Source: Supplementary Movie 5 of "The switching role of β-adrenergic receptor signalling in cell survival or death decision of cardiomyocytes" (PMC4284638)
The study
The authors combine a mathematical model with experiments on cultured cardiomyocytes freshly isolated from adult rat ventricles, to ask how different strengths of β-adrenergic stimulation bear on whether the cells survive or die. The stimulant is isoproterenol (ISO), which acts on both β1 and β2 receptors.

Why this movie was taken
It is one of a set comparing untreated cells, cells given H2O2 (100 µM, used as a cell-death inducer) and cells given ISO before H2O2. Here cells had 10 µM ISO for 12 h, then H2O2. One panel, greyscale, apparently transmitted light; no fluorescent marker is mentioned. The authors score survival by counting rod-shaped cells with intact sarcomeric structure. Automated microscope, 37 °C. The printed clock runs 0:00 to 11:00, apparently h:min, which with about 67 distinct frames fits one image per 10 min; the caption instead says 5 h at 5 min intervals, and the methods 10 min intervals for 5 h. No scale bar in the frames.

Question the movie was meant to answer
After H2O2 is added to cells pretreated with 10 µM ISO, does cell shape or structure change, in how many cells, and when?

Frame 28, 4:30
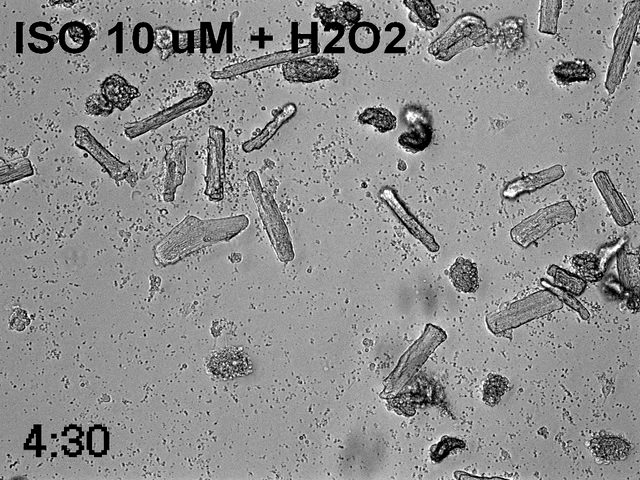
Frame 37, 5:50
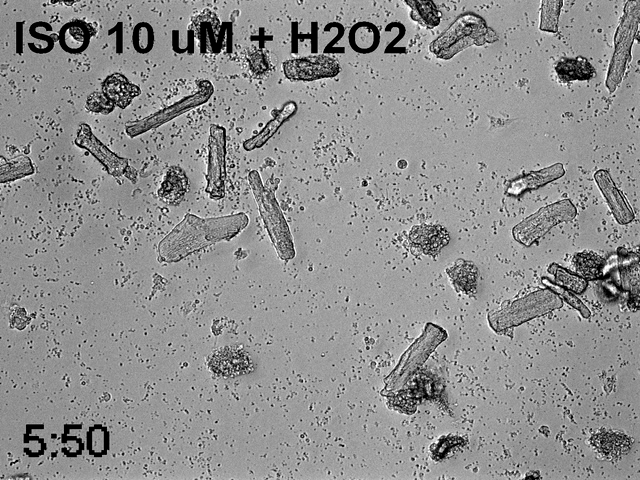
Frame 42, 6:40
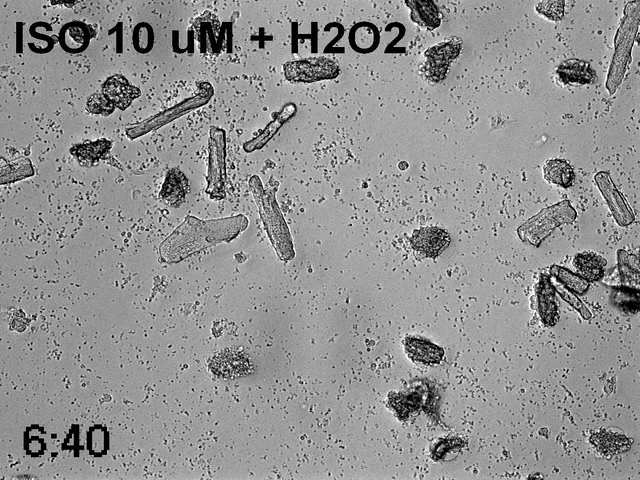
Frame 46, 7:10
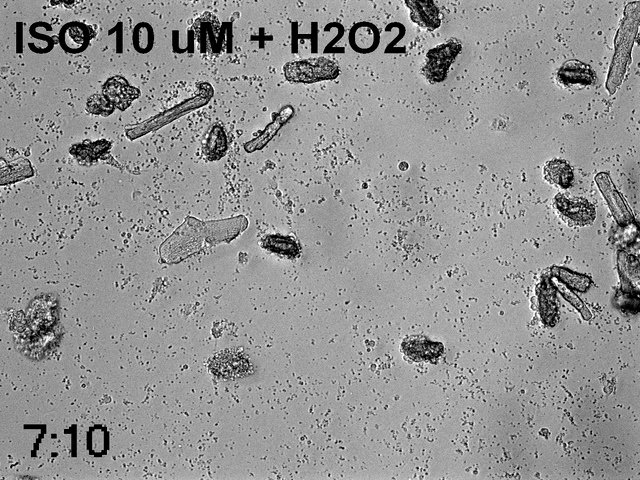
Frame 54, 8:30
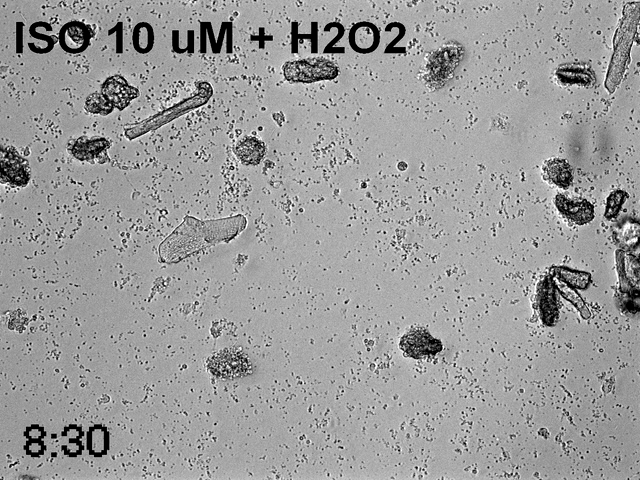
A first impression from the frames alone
A square, half-length, bleb-free state lasts more than five hours before final collapse, suggesting two kinds of contracture in one field. Seen: between 3:50 and 4:10 this rod shortens to about half its length but keeps straight sides, square ends and a smooth margin until about 10:00. It is a small square at 10:20 and a narrow dense body by 10:40. Most other rods become round, dense or bubbly within one or two intervals. Established: in anoxia work on isolated myocytes, ATP-loss rigor gives shortened, squared cells, while calcium-driven hypercontracture of re-energised cells gives rounded, blebbed ones. Inference: the block may be held in low-ATP rigor while most neighbours undergo calcium-driven hypercontracture, so a rod-versus-not-rod score would merge two mechanisms.

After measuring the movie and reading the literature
One dying heart cell pauses half-shortened for hours
In this movie, 1 of 22 heart cells followed under peroxide shrank to half its length, stayed a smooth square-ended block for about six hours and then collapsed, while 18 others collapsed within about 10 to 20 minutes; the cause was not tested.

What the movie cannot test comes first. It has no ATP, calcium or membrane-integrity signal and no inhibitor, so it cannot say whether a pause is low-energy rigor or whether the fast collapses are calcium-driven. What can be checked is shape and time.

Adult heart muscle cells are rods that usually contract into dense or blistered balls when they die. I followed 22 rods to collapse in the field given 10 uM isoproterenol then H2O2. Eighteen went from an elongated cell to a rounded, dense or blistered body in one or two 10-minute intervals. One, the broader rod of the crossed pair, did not. Between 4:00 and 4:10 it dropped from about 80 to 40 pixels, then kept straight sides, square ends and a smooth margin until about 10:10. Length was 38-41 pixels at sampled frames through 54, then 36 and finally about 30 at frame 65. It was a small square at 10:20 and a narrow dense body at 10:30.

The other three paused in compact, little-blistered shapes, but none is a square repeat: one was bent, one had been bent or tilted, and one was already tilted at the start. All three then blistered. Some fast cells also changed gradually beforehand. The field therefore does not divide into two clean classes, and stages of one path with variable dwell time describe it at least as well.

Rigor-like contracture followed by terminal collapse is my best guess, about even odds. A review describes low-ATP, membrane-sparing rigor contracture and shortening in two steps in isolated cells. Several measurements cut against a simple version. Width did not increase, the margin darkened clearly on one side only, shortening is larger than the review's rod-retaining description, and the final body looks like those of cells that collapsed at once.

Restraint is the main rival. One end stayed pinned, shrinkage began around the time the last neighbours collapsed or separated, and collapse followed within about an hour. The free cell stayed square for about 50 minutes, but was already shortening. Tilt is less likely, though constant width keeps it open.

No clear equivalent appeared in sampled frames of five other movies, three with H2O2. Nothing ties the pause to isoproterenol. Fig. 4 and the text passages read do not mention it; the supplement was text-searched without a match, its pages not viewed. What is new is one cell's long pause: a modest caution about a rod-or-not score, too small to alter published rates.

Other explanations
(1) Restraint by neighbours or adhesion, about 23%. For: the left end stays pinned near x=550; neighbours touch the block for most of the plateau; length falls between frames 54 and 60, spanning the thin neighbour's collapse (56); the dark body separates by about 60-61, and final collapse follows within about an hour, at 66-67. This partly meets the first reader's own refuter. Against: it stays square and unblebbed for about 50 min when free, though it shortens by about 12% (46.6 to 40.9 px), and loss of the upper neighbour at frame 45 hardly changed its length (40.5 to 39.5 px). (2) Sustained partial calcium contracture, about 14%. For: ionomycin leaves partly shortened cells for hours. Against: those look ragged, not square. No calcium signal. (3) Tilt or folding, about 11%. For: constant width, a small step at the left end, and cell F is visibly tilted. Against: halving needs about 60 degrees of tilt, yet both ends look in focus (by eye). (4) Splice, focus or duplicate-frame artefact, about 2%: duplicates found, none at the two transitions.

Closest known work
Nearest: PMC12325465 (opened), a review separating rigor-type contracture (low ATP, less shortening, early intact membrane) from calcium-overload contracture, describing rigor shortening then further hypercontracture on reoxygenation in isolated adult myocytes, and citing ROS-induced MPTP opening followed by rigor contracture. Left as new: only one cell's roughly six-hour square plateau under H2O2 after ISO; the passages read give no such duration. PMC12872633 (opened): videos of isolated rat myocytes contracting after ATP depletion, scored as irreversible shortening to minimal length; no square stage in passages read. PMC7589681 (opened): lag, calcium overload, then fast hypercontracture and membrane rupture; resembles the fast events, different stimulus. PMC4284638: source paper (opened). PMC5487341: abstract only. Ladilov 2003 was seen only as a reference in the review.

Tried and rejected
Automatic segmentation failed before frame 60 (merged with neighbours); replaced by axis profiles with hand-set axes. First comparison strips were mis-centred for many cells and redone. Equivalent blocks sought in the H2O2 and 10 nM ISO + H2O2 movies: none clear in sampled frames. Two separate final fates: not supported, because the block and the paused cells all later collapse. A, B and F are not square repeats: A is bent and waisted, B was bent or tilted at the start, F was already tilted at frame 1 so its shortening is not shown. Seven literature searches returned no direct H2O2 time-lapse of rod-square-round; titles and abstracts only, so weak evidence of absence. Not run: viewing supplementary PDF pages; full census of the other movies.

